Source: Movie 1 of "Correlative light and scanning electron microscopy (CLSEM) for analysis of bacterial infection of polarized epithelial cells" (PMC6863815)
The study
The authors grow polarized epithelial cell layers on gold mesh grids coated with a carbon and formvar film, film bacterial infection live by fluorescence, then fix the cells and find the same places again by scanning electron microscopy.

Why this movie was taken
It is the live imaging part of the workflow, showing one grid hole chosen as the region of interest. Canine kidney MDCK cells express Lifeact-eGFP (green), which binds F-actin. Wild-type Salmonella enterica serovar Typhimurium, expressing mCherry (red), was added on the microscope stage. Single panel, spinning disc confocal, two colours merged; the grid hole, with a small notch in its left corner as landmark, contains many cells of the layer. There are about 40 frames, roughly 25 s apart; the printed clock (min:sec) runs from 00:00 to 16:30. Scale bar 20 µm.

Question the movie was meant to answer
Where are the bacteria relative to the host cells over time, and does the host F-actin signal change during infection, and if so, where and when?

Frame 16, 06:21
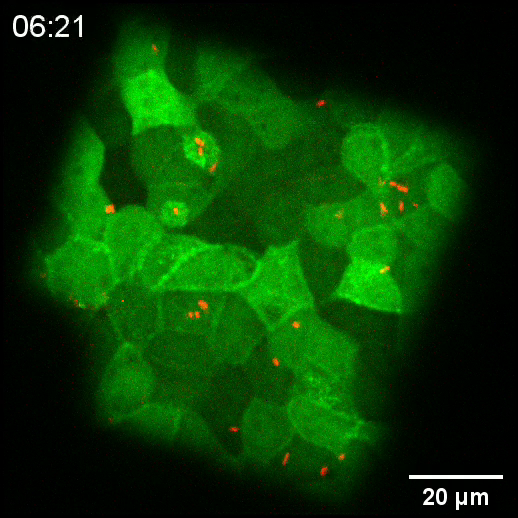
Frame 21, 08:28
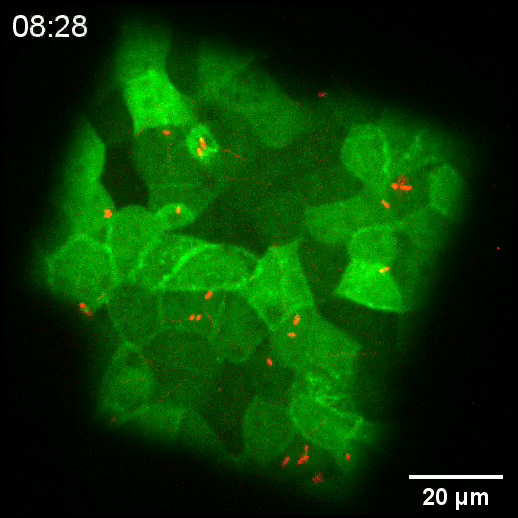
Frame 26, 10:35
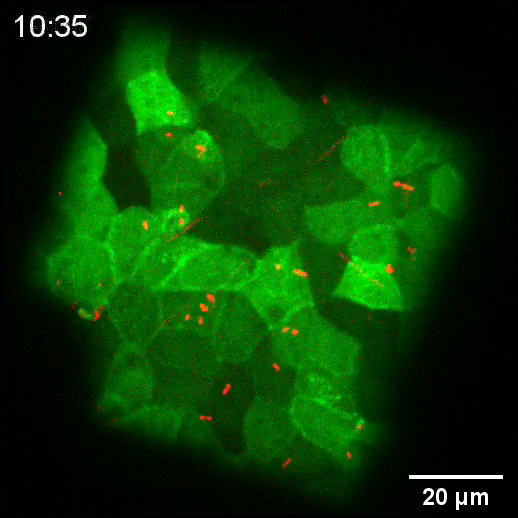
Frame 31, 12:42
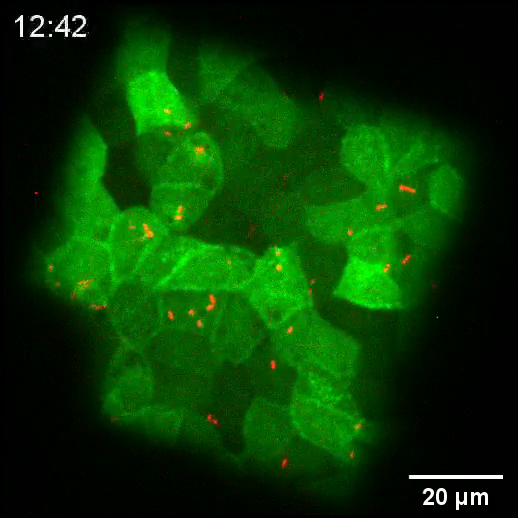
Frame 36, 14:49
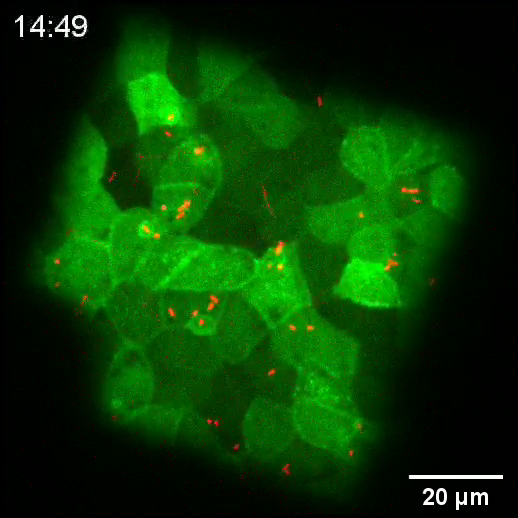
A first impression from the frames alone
The second ruffle's F-actin moves off its founder bacterium, then condenses around a later arrival. The founder stays in place while the F-actin centred on it shifts a few micrometres toward the cell border. By 08:28 it forms an arch with the founder on its rim. By 10:35 a compact ring holds a different bacterium, which stays as the ring collapses. The actin machinery can therefore separate from the bacterium that started it. Possible causes are spreading active GTPase or effector, a travelling actin wave, or a restart by the second bacterium.

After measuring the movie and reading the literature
Salmonella ruffle grows lopsided, then catches another bacterium
In one ruffle, the ring of host actin raised by a single Salmonella spread unevenly until its starter sat on the edge, and a second bacterium was first seen inside the ring only after actin had risen there, shortly before the ring shrank beside both.

First, what could not be tested: whether the actin signalling zone moved sideways, or a tall cup leaned while its base stayed with the bacterium. That needs volume imaging and a Rac or Cdc42 reporter. Methods do not say whether the movie is one plane or a projection. The finding rests on one ruffle of three measured, in one movie; the second movie is a crop of the first.

Salmonella enters epithelial cells by raising an actin-rich ruffle that later retracts. The first reader proposed that this ruffle's actin left its founder and condensed around a later bacterium. The first half holds in the image plane; the second mostly does not.

Actin is centred on the founder within about 0.3 µm in frames 9-15. The centroid is 1.1-1.4 µm away by frames 18-20 and 2.2-2.8 µm by frames 24-28, while the founder moves about 1 µm or less after drift correction. The founder-side edge withdraws 1.7 µm in about 100 s as the far edge reaches its furthest point. The founder ends on the rim, not apart from it: it is never more than 0.46 µm from the actin mask. "Separation" is therefore too strong. Drift, bleed-through and noise are too small to produce the offset.

The newcomer is first seen in frame 26 (10:35). Actin at its landing site rises across frames 23-25, from 137 to 172, although the cell body also rises by 9 levels. By eye frame 25 shows a ring with nothing inside, though its contour is open at the bottom. The newcomer sits 1.1-1.6 µm off the actin centroid, closer than the founder does. It then draws toward the founder, from 2.3 to 1.5 µm, and the residue adjoins both. A restart by the newcomer is thus unlikely for the early rise, but it may have prolonged the ring.

The best account is a lopsided ruffle retracting unevenly and capturing a passing bacterium. Against generality, the Movie 2 ruffle stays within 0.8 µm of centre, and ruffle 1 becomes eccentric only when several bacteria have merged there.

Figs 2, 5 and 8 and the supplement show open cups, retraction and several bacteria per ruffle, with no measurement of offset; Fig. 3 was not opened. Capture of latecomers is published (nearest; also 28, 36), as is expansion and collapse of circular dorsal ruffles. What remains new is one measured time course of a known behaviour.

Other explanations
Rivals 1 and 2 can hold together with the best explanation, so the percentages do not sum to 100.
1. Founder still at the ruffle base, offset produced by folds leaning out of the plane: about 45%, untested. For: founder never more than 0.46 µm from the actin mask; local cell deformation; overhang of the dark neighbour in frame 25; ruffles of polarized MDCK are about 2-4.5 µm high. Methods do not say whether the movie is a single plane or a projection.
2. Self-propagating actin front as in circular dorsal ruffles: about 15%, untested. For: ring expands, then shrinks. Against: reported rings reverse 5-10 µm short of the cell edge, this one reaches it; no signalling reporter.
3. Restart by the second bacterium: about 10% for the re-brightening; it may prolong the ring in frames 26-28. For: centroid nearer to it, brighter actin in frames 26-28. Against: rise over frames 23-25 precedes its first sighting; an unseen visit between 25 s frames is not excluded.
4. Drift, bleed-through or noise: under 3%.

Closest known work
Nearest: PMC3406100 (opened at passages): motile Salmonella stop and dock at existing ruffles and enter cooperatively. Same: a latecomer joins a ruffle started by another. Differs: HeLa, no tracking of actin relative to the founder in the passages read. Left as new: one measured time course in which the actin centroid moves 2-3 µm off the founder and actin at the landing site rises before the latecomer is seen.
PMC10018140 (opened): same laboratory and Lifeact MDCK; ruffle growth, retraction, blebbistatin effect; measures area and intensity.
PMC11183102 (opened at passages): starter bacterium and cooperative entry in MDCK.
PMC7224572 (opened at passages): ruffle height in polarized MDCK, capture of latecomers.
PMC5481797 (opened at passages): circular dorsal ruffles expand, reverse and collapse; not bacterial.
PMC11006906 (opened at passages): membrane supply; not positional.
PMC8355319 (not opened, abstract): ruffle to macropinosome in 3D.
Lorkowski 2014, PMC4019164: could not be opened; known only as cited in a check.

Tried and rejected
Drift: rejected, offset measured within frames. Bleed-through: rejected. Ring centred on the newcomer: rejected, 1.1-1.6 µm off. Movie 2 as replicate: rejected, a crop. Ruffle 1 as a firm repeat: rejected, several bacteria merge. Founder coordinates for frames 30-31 in a check merge with the newcomer, so separate peaks from a check were used. My first report called the structure nearly closed at frame 25 without saying that the contour is open; corrected.

